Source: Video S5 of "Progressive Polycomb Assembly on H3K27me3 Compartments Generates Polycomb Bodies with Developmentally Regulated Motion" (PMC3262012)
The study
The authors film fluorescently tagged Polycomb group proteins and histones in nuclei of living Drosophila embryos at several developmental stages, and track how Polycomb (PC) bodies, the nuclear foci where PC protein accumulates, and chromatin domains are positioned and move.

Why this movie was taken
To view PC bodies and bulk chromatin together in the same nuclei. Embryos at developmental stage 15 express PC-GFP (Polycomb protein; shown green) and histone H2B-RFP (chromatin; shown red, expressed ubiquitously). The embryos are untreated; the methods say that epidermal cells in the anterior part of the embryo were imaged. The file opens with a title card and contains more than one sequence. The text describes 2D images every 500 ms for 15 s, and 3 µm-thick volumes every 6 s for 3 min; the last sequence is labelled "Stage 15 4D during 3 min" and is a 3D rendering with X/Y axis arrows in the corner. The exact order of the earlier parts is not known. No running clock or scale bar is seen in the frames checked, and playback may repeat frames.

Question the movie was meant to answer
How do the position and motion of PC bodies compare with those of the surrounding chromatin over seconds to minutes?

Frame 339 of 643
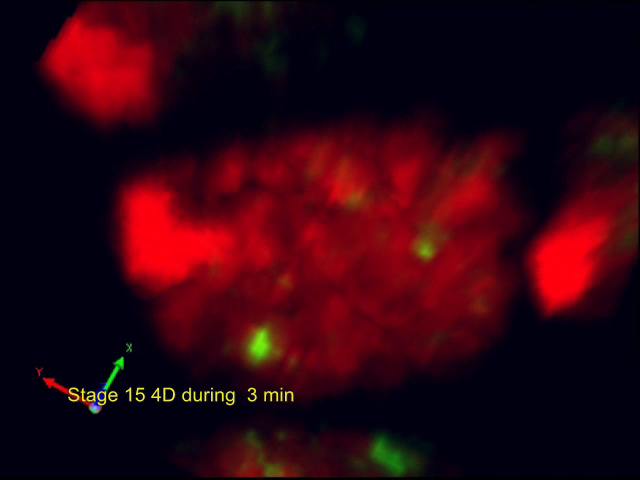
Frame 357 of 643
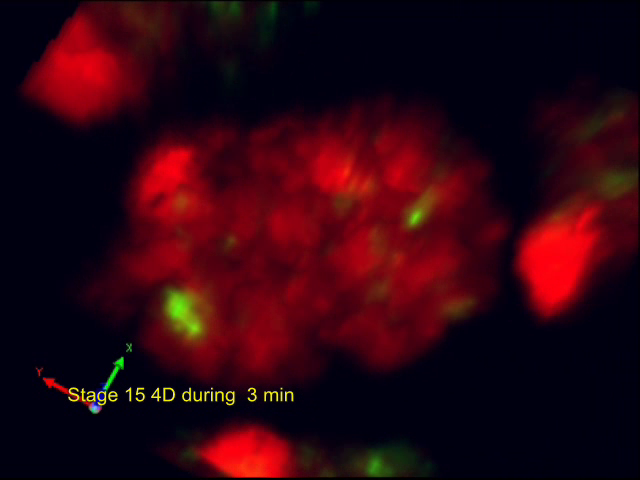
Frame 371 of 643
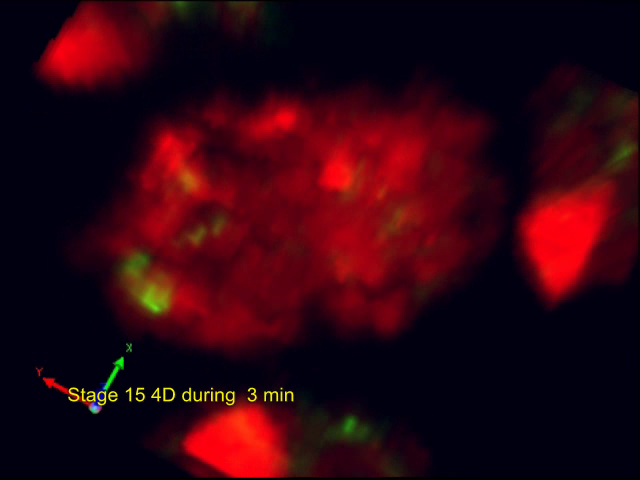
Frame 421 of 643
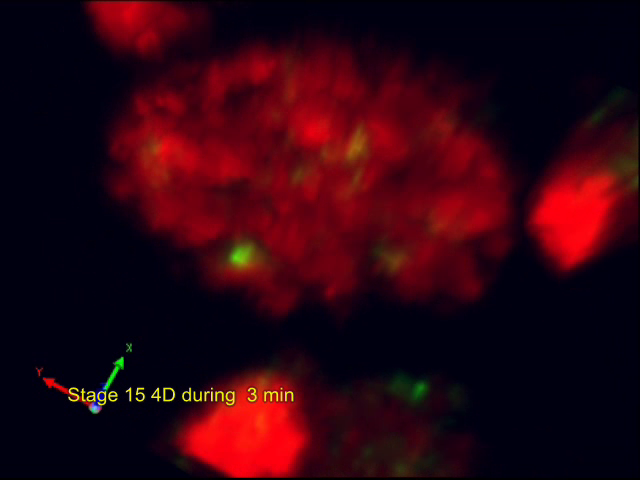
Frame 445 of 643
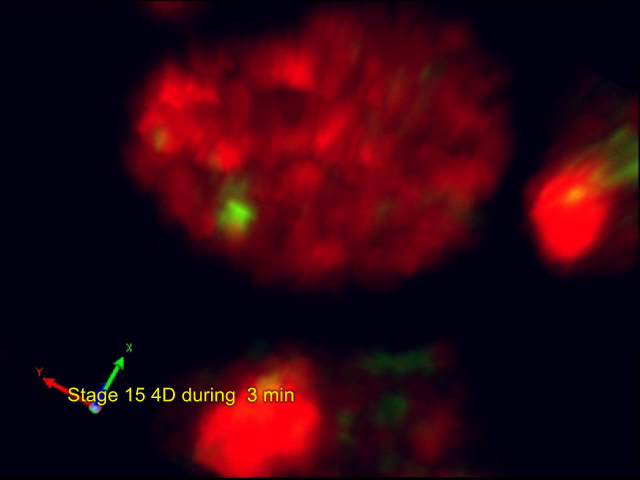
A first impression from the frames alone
A PC domain makes a long out-and-back excursion while another focus in the same nucleus stays nearly fixed. Seen: the main body moves toward the pole holding the dense H2B block until about frame 389. It reverses until about 421, then stops. While it moves outward, the far-side PC focus shifts much less (292-357), and neighbouring nuclei do not make the same swing. On the return, the H2B just around the body follows it but H2B across the nucleus does not. Established: interphase loci usually explore small territories. Inference: a whole chromatin neighbourhood may swing elastically, for example by local nuclear deformation or a tethered edge domain being pulled and released. Nuclear roll could also do this if the two foci lie at different depths. The 3 µm slab limits how large a relative shift pure roll can produce, so the raw data can test it. The body fades to a trace around 329, so its identity is likely but not proven.

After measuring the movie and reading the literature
A turning nucleus explains much of Polycomb swing
In one living fly-embryo nucleus, a bright Polycomb spot sweeps sideways and partly back within three minutes, and the chromatin across the nucleus turns in the same sense, which accounts for roughly half or more of the sweep out and about half of the return.

The test that would settle this, registering raw 3D stacks against a nuclear-envelope marker, cannot be run on a rendered movie. A simpler test, rigid rotation in the picture plane, was run and does not suffice.

What is seen is one event in one nucleus. A bright Polycomb body goes from near the middle of the nuclear length to the left end by frame 393, then returns about half way by frame 437. The series holds 31 distinct volumes over 3 min. A far-side focus shifts much less, although I cannot be sure it is one focus throughout. Neighbouring nuclei do not share the sideways swing. The claim that nearby H2B follows the body home is not confirmed: it vanished when PC pixels were masked.

The chromatin is turning too. H2B rotates about 12 degrees one way while the body drifts right, about 40 degrees the other way while it moves left, and about 9 degrees back as it returns. Bootstrap ranges exclude zero in each phase, and all four halves of the nucleus agree in sign. H2B turning occurs in 2 of 2 nuclei in the volume series, with a sustained reversal in 1 of 2; in the second, the PC body turns by about the same angle as H2B. The dense H2B block at the left pole also leaves the slab and partly returns while the neighbours' blocks stay, which suggests tipping.

How much does this explain? Allowing stretch and shear, H2B more than 60 px from the body predicts -176 of -242 px outward and +58 of +113 px on return. With a 100 px exclusion it is -126 and +55, and the return range includes zero. The vertical motion is over-predicted in the main outward phase. The outline also tilts opposite to the interior, and correlation with rotation is modest (1 of 29 circular shifts as extreme). The remainder may be depth, mistaken identity at weak steps, or a true local excursion. I put nucleus-wide motion as main cause at 60%.

The paper shows part of this outward leg in Fig 5J as coordinated motion, with time labels that by eye do not fit the movie. It subtracts the nuclear centre and I found no mention of rotation. Earlier work already warned of this (PMC535927). New here is only the return leg and the turning in these two nuclei. What drives the turning, and any elastic tether, are untested.

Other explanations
1. Local edge domain pulled and elastically released. About 17%. For: about half of the return and part of s5-12 is left over after affine H2B motion. Against: nearby masked H2B does not follow the body; distant H2B moves in the same sense. Elasticity and tethering untested.

2. Different PC foci at different depths joined into one track. About 18% as main cause. For: the body is a trace at s11, weak at s20-21, two-lobed at s18 and s25, and the section changes as neighbour blocks enter. The residual return falls mostly in steps s21-25, next to these weak steps. Against: 57 px over the s10-s12 gap is close to speeds just after it.

3. Stage or tissue drift alone. About 3%. Neighbours share upward drift but not the x swing or the block's return.

4. Playback artefact. About 2%. 31 distinct steps, no splice inside the series.

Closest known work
Nearest opened: PMC3262012 (source; passages and figures read). Same nucleus and same outward leg, read as coordinated PC-chromatin motion. Left as new: the return leg, and that H2B across the nucleus turns with it.

PMC535927 (TIKAL; opened, passages read): nuclear translocation, rotation and deformation overlay true particle motion and need registration. The caution is thus known; different particles and cells.

PMC10022681 (opened; search words matched only the abstract): coherent chromatin motion across the nucleus in human cells.

PMC10786458 (not opened, abstract): induced, highly reversible intranuclear chromatin displacements over 1 micron. PMC7168861 (not opened, abstract): 0.3-3 micron domains of chromatin dynamics.

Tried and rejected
Unmasked local H2B matching: apparent following disappeared after masking. Rigid rotation alone: insufficient, above all on the return. Outline orientation as a proxy: about 11 deg outward and opposite in sense to the interior H2B; possibly a section effect, and it counts against a simple rigid in-plane turn. Stage 15 parts of S2 and S6 were viewed but not tracked. No 3D fit possible.

